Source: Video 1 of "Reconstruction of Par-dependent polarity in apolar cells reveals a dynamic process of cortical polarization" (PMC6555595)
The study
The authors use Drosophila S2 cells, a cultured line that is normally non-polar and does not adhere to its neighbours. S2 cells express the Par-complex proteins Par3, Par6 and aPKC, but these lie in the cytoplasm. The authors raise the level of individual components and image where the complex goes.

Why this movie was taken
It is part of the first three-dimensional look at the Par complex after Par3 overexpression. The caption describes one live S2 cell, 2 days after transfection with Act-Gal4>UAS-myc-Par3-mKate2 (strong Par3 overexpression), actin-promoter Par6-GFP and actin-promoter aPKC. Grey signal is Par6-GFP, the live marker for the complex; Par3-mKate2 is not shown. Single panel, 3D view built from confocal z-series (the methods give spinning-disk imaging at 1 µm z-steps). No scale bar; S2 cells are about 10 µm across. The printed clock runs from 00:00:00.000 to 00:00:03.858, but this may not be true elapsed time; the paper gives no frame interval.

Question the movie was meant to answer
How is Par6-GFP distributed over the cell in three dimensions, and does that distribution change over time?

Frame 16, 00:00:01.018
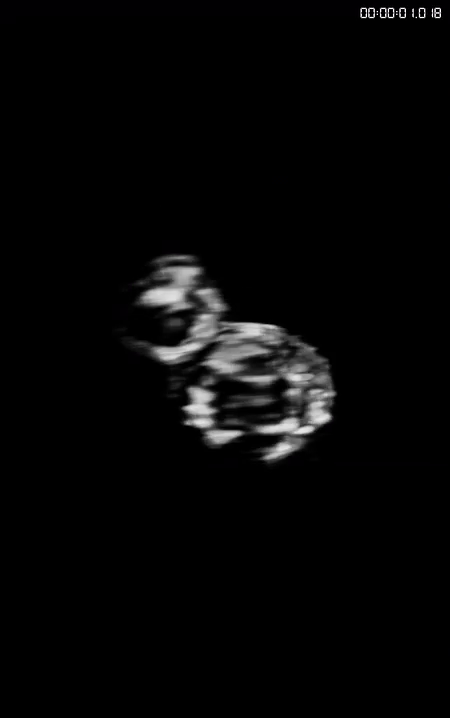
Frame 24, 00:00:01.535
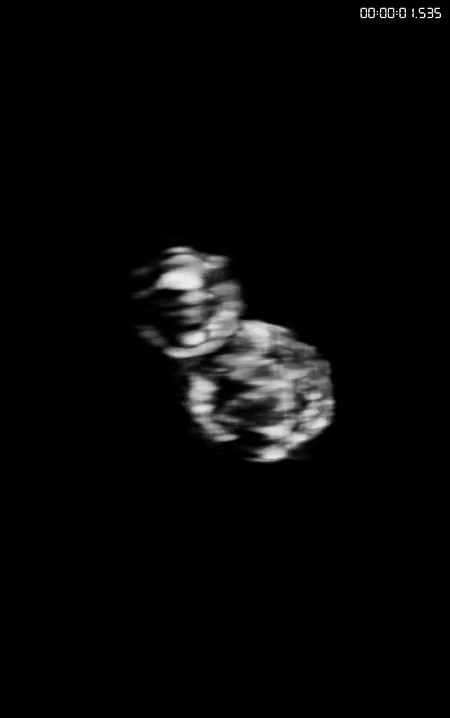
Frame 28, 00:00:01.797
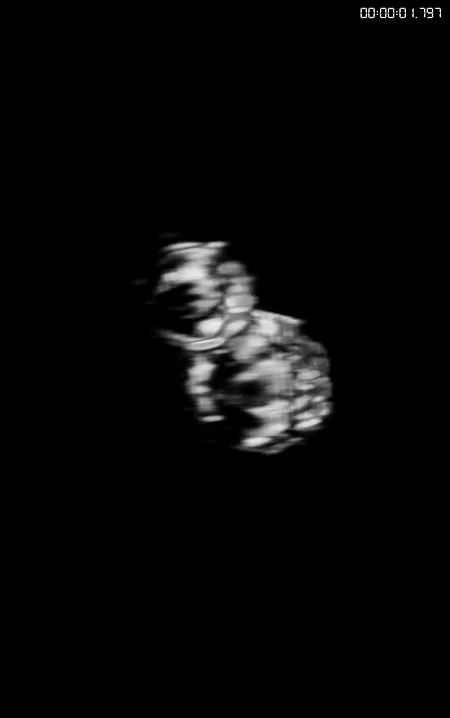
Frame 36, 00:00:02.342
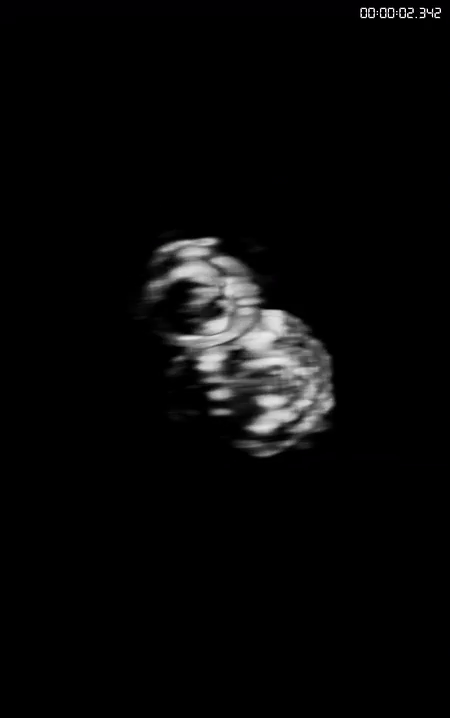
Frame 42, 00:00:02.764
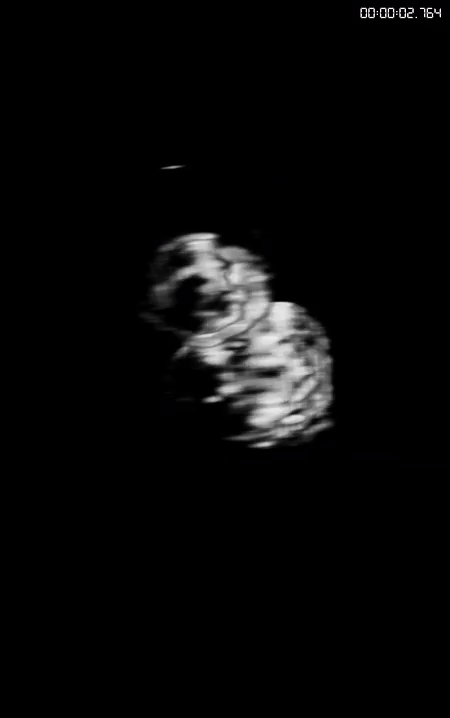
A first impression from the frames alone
A nearly continuous Par6 column separates into a row of bead-like islands. Seen: the column is a scalloped, nearly continuous body at frames 16-24, bends into a curved band, then straightens and resolves into roughly four stacked patches by frames 28-35. The gaps widen by frames 36-40. Several beads remain bright as the gaps open. Inference: a band that necks into beads could be a fluid-like condensate breaking up, a string of cluster units pulled apart by cortical stretch, or a folded sheet turning edge-on. The scalloped outline before separation suggests the units already existed inside the band, which would make large islands assemblies of smaller ones.

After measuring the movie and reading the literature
Par6 bead row joins, then parts again
In one place on one fly cell, separate bright Par6 clusters close up into a band and then show gaps again as signal is lost, which fits the fusion and splitting of Par islands already reported, although one rendered 3D view cannot tell this from a change in viewing angle.

Par-islands are cortical clusters of Par3, Par6 and aPKC that form in S2 cells when Par3 is overexpressed. The first reader saw a Par6 column separate into beads in Video 1. This is one event in one movie, and the decisive test, separate spots in single z-planes at frames 16-24, cannot be run on a rendered view.

What is seen: the lit part of the column falls from 1.00 at frame 20 to 0.58 at frame 38, and it falls at every threshold tried. The number of pieces is less secure: one to four at threshold 100, but three and three at threshold 160. The same place held separate spots earlier, four at frame 8, which close up by frames 12-16. Lit area halves by frame 40 while length changes little to frame 38. That speaks against a conserved thread simply necking or being stretched, but rendered area is not volume.

What is inferred: my first report favoured a patch turning edge-on. Further tests did not support that ranking. Signal is sharper in y than in x, yet the gaps close and open along y. Sliding the two ranks of frame 8 over each other did not produce a solid band: 0.78 to 0.86 lit. In Video 3, where the view turns with the clock stopped, the main cell's component count did not fall over frames 1-17, so the joining I described there by eye is withdrawn; a rim row did come apart by view alone, though part of it left the box. The two lobes moved up together as the band opened, by 26-31 pixels, but the lower right region moved only 14.

I now put real closing up and parting of islands at about 50% and viewing angle at 42%. Whether the islands truly fused or only touched, and what moved them, is untested. None of the four other movies opened gives a confirmed repeat; a chain in Video 6 joins for one time point only and its blobs cannot be matched.

The behaviour is largely in print. The source paper reports repeated fusion and fission, shows dissociation in Figure 5E, and says islands never unify. In neuroblasts, patches join into a cap and break up again. Figure 1, Figure 3 and its source data, which cover the same overexpression, do not show this event. What remains is whether joined islands stay distinct inside the band. One column whose beads cannot be followed does not show it, so interest is low.

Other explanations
(a) Viewing angle: a patch turning edge-on and then away, about 42%. My first report put this first; new tests did not support that ranking. For: x is probably close to the coarse z axis (inferred); in f22-28 the column moves up about 31 px, upper lobe about 26 px; in Video 3 at fixed clock a rim row goes from two segments to three and lit 0.74 to 0.58 by view alone, f5 to f7, though part of it leaves the box. Against: the lower right region moves only about 14 px, so not a rigid shift; the rank-sliding test failed; the claim that Video 3 rim islands run together by f9-17 was by eye, and component counts in the main cell box do not fall over f1-17 (21 to 20 at threshold 90, 13 to 14 at 120). The earlier range of 24-39 in a check mixed in a second cell; main-cell range is 14-27. Neither sliding nor box counts models a full 3D turn. (b) Fluid thread necking into beads, about 3%: scalloped outline for it; prior beads and lost signal against. (c) Cortical stretch, about 4%: length 57 to at most 73 px is slightly for; gaps widen mainly with lost area. (d) Codec, bleaching or display artefact, about 1%: frame mean does not fall (7.1 at f20, 7.8 at f40).

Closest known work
Nearest: PMC6555595 (source; opened in passages): same system and marker, fusion, fission and dissociation of islands reported; this column is one more possible example. PMC6524966 (Oon & Prehoda 2019; opened in passages): neuroblast aPKC foci fuse into patches, join in a cap, and the cap breaks into patches similar to those before; same order of events, but mitotic, actin-dependent and whole-cap in scale. PMC7211019 (2020; opened in passages): Par3/Par6 condensates fuse and exchange; droplets turn gel-like and rarely fuse after 20 min; no band breaking into beads in passages read. PMC8174105 (LaFoya & Prehoda; opened in passages): aPKC patches form at membrane domains and move with them. Left as new: only whether joined islands keep their identity, which is not shown here.

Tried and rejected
Viewing angle as the leading explanation (first report, 65%): lowered to 42% after the rank-sliding test did not yield a solid run and main-cell counts in Video 3 did not show joining by viewpoint. Video 6 as a repeat: dropped, blobs cannot be matched. Segment count as evidence by itself: threshold-dependent. Whole-box component count: mixed in junction material, replaced by row profile. Optical flow: regions differ and the estimate is bound to the projection. Bead tracking through f14-24: peaks merge. No scale bar or frame interval, so no speeds or volumes.

